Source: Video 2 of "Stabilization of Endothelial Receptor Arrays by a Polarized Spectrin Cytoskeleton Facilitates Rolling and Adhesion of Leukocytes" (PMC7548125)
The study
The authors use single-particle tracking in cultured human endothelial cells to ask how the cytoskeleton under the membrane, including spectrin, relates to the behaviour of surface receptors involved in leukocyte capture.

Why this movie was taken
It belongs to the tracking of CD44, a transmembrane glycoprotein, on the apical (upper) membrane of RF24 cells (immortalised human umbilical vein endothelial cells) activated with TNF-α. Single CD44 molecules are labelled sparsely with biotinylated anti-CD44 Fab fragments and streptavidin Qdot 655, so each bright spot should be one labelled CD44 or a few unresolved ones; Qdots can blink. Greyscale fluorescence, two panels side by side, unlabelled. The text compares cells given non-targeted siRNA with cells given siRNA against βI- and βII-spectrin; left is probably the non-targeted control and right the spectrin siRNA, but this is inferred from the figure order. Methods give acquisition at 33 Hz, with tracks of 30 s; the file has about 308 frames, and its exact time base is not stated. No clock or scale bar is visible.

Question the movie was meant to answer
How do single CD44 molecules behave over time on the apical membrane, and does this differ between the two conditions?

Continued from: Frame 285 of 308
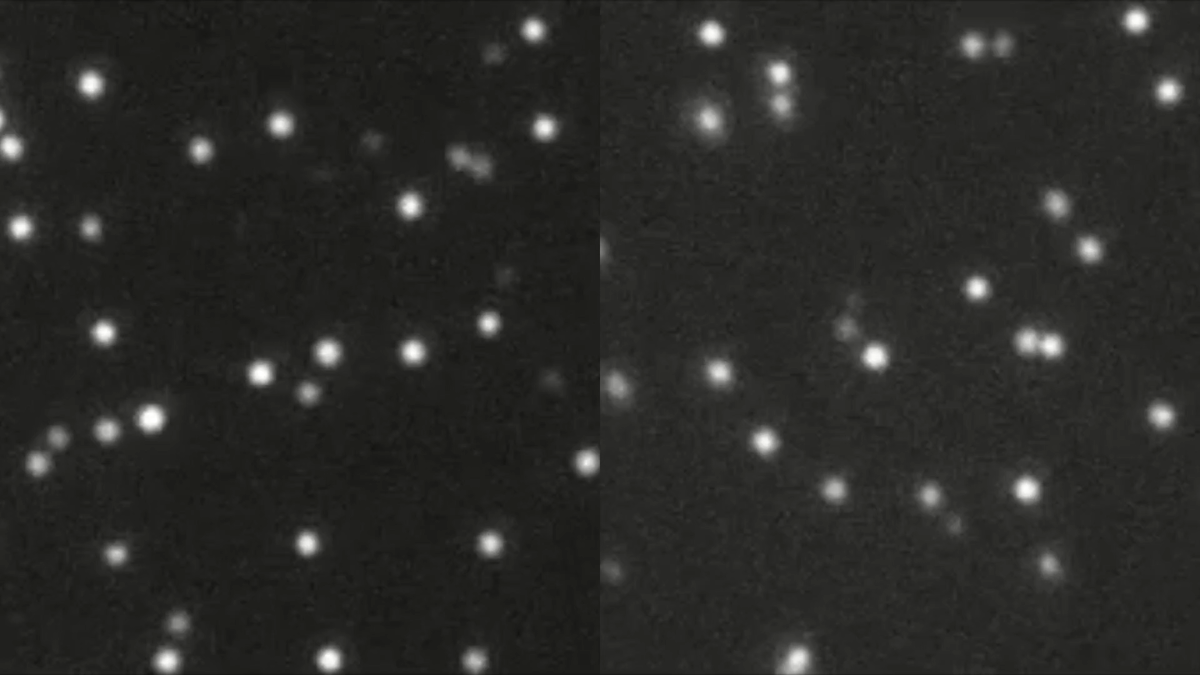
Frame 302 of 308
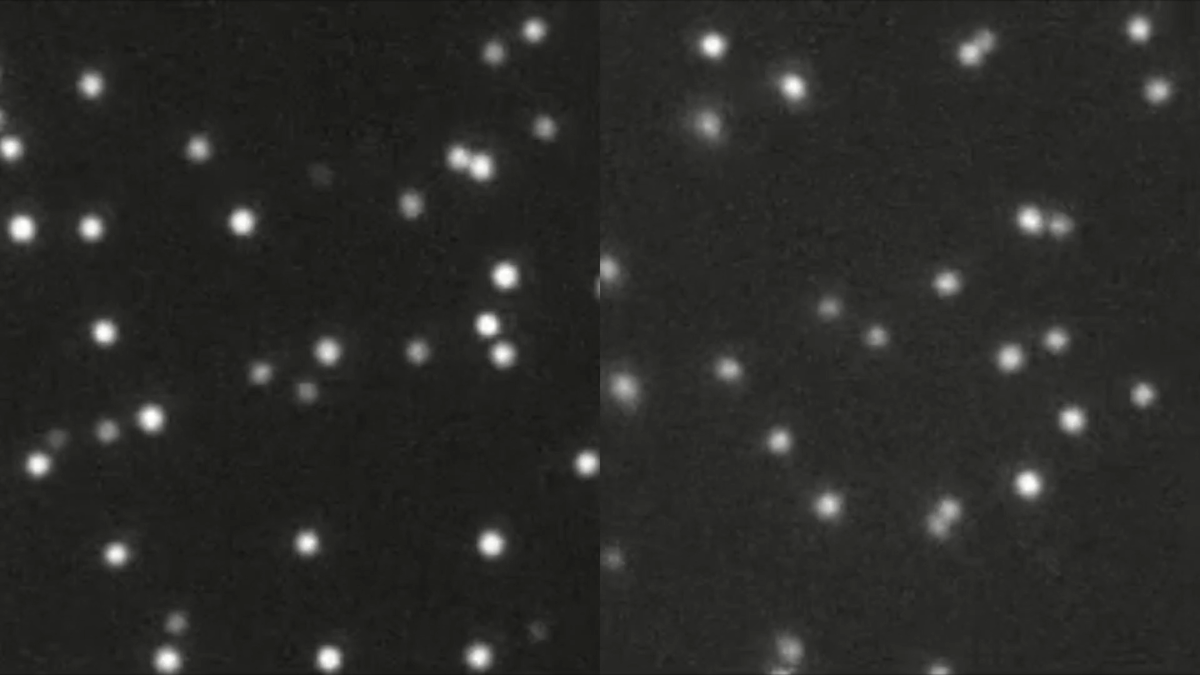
CD44 in the right-hand, probably spectrin-depleted cell still breaks and makes contacts, as expected of receptors diffusing with little restraint. The touching pair at centre-right, for which I gave association some weight, opens to nearly two spot widths as one Qdot dims and recovers, so that contact was prolonged but not stable. Two molecules above it approach, spread apart, then end touching. Near the top left of that cell, an upright pair tilts and closes into one unresolved spot, while the pair nearer the top turns and stays close; slow diffusion, weak association or shared confinement would fit. Another molecule shifts about a spot width toward the left.

In the left-hand cell, probably the control, CD44 shows no clear escape this time. Several Qdots darken or light up, including one that flashes on, fades and returns at the same site, so receptors remain held through the labels' blinking. Held against wandering CD44 thus persists almost to the end, consistent with spectrin limiting mobility, though one cell per condition cannot prove it.

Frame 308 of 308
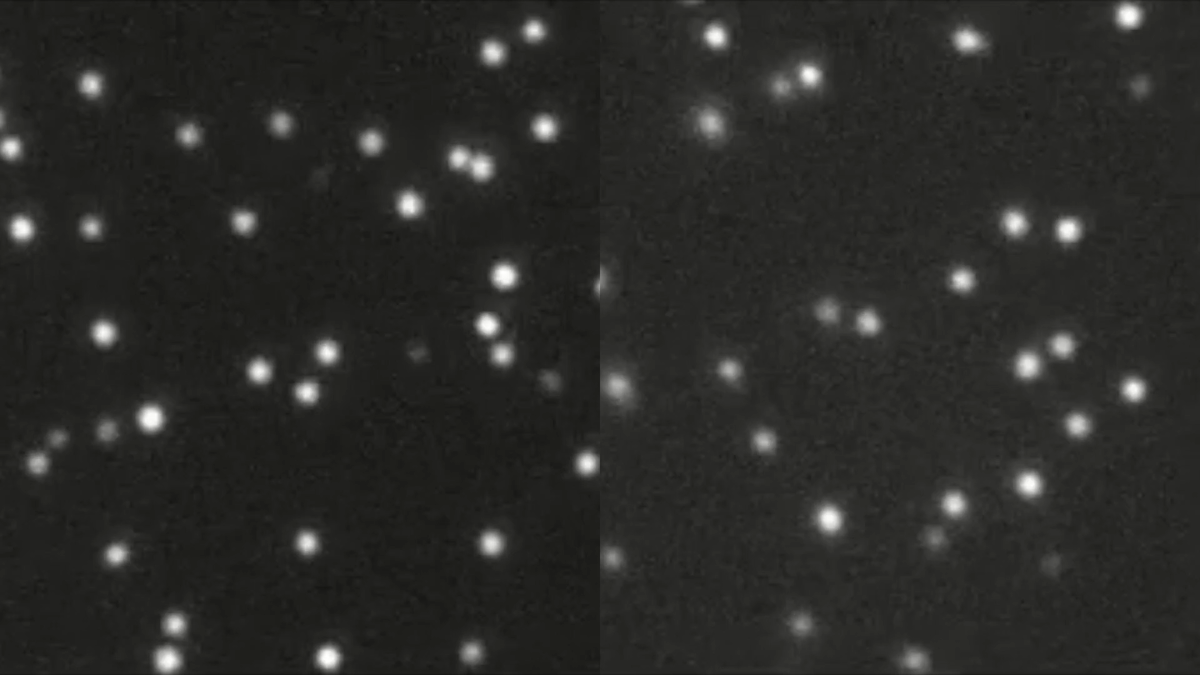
CD44 in the right-hand, probably spectrin-depleted cell ends the movie still diffusing in and out of contact. The pair merged near the top left reopens into two molecules about a spot width apart, while the pair nearer the top turns and closes until barely resolved. At centre-right, two touching molecules part to nearly two spot widths; one Qdot goes dark and returns further away. In the lower pair, one label vanishes and reappears about half a width lower, so those receptors probably separated while one was unseen.

In the left-hand cell, probably the control, the same wandering CD44 in the upper left moves in two small steps, over half a spot width in all, then pauses, probably another hop or re-anchoring. Most others hold still; Qdots light up nearby and keep their sites.

Overall, the control shows long restraint, with most of the travel made by a few receptors, and the other cell widespread wandering with some held molecules. This fits spectrin limiting CD44 mobility alongside other anchors, but two cells cannot establish the cause, and persistent pairs do not prove clustering.

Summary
CD44 crosses the apical membrane of these inflamed endothelial cells. From other work, its tail can link to ankyrin, and so to spectrin, and to actin through ERM proteins (PMC8421618). Tethering, or corralling by the mesh, would keep it in place for leukocyte capture. Times here are frame numbers, because the time base is not stated.

In the left-hand cell, probably the control, most CD44 holds its site from frame 1 to 308 while Qdots blink: 28 of the 32 positions labelled at the start are still occupied at the end. A few molecules slip and pause, such as the one at the right edge, which shifts around frames 159–173 and then stays. One is mobile throughout. It leaves a touching pair by frame 17, moves and pauses along the row, and can be followed to the upper left at frame 308, more than three spot widths away.

In the right-hand, probably spectrin-depleted cell, CD44 wanders in small, unsynchronised steps from the start. Contacts repeatedly form and dissolve, and only 1 of 27 starting positions is still occupied at frame 308, although some molecules barely move for long periods.

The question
Single CD44 molecules are mostly held in the left-hand cell and mostly roaming in the right-hand one, so their behaviour does differ between the panels. Over 40 frames the typical shift is about a tenth of a spot's half-maximum width on the left and 1.4 widths on the right. On the right, squared displacement grows almost in proportion to time up to 80 frames, as in nearly free diffusion; on the left it hardly grows. Frames 1, 67, 159, 250 and 308 show this best: most left-hand sites recur, whereas the right-hand arrangement is largely replaced. Intervals ending at frames 141, 217 and 285 show roaming of about two spot widths. Neighbours moving in different directions, beside a spot that stays put, argue against drift.

The movie answers the question partly. The difference is clear and fits spectrin limiting CD44 mobility, but panel identity is inferred and there is one cell per condition. Tethering cannot be told from tight confinement, crossing or overlapping tracks can swap identities, and without a scale or time base neither diffusion coefficients nor knockdown is shown.

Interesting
1. Some CD44 stays held in the right-hand cell. A broad, soft spot in its upper left keeps its place in every frame, and a faint one toward the lower right keeps flashing at one site. Another, near the top, wanders about two spot widths by frame 80, is then held for about 100 frames, and later moves again. Held molecules could be anchored by ERM-linked actin or surviving spectrin; the permanent ones could also be internalised or stuck label. That they are immobile is sure; the cause is a guess. Tracking CD44 lacking its ERM-binding site, with an actin or ezrin marker and an acid wash to strip surface label, would test this.

2. Mobility in the left-hand cell is concentrated in a few molecules: only 3 of 40 followed typically move more than half a spot width in 40 frames, and many of the slips belong to the single receptor that left the pair. It moves and pauses, while neighbours hold still. This could mean anchor release and recapture, gaps in the mesh, or a receptor that binds its anchor poorly. I am fairly sure of the steps and of this molecule's identity, less of the cause. Dwell-time analysis with labelled spectrin could separate these.

3. One touching pair in the left-hand cell's upper right keeps its spacing within about 3% and its orientation within about 2° throughout. It may mark two nearby anchors, or one cluster held rigidly; chance is possible. Two-colour tracking and pair statistics against random placement would test this.

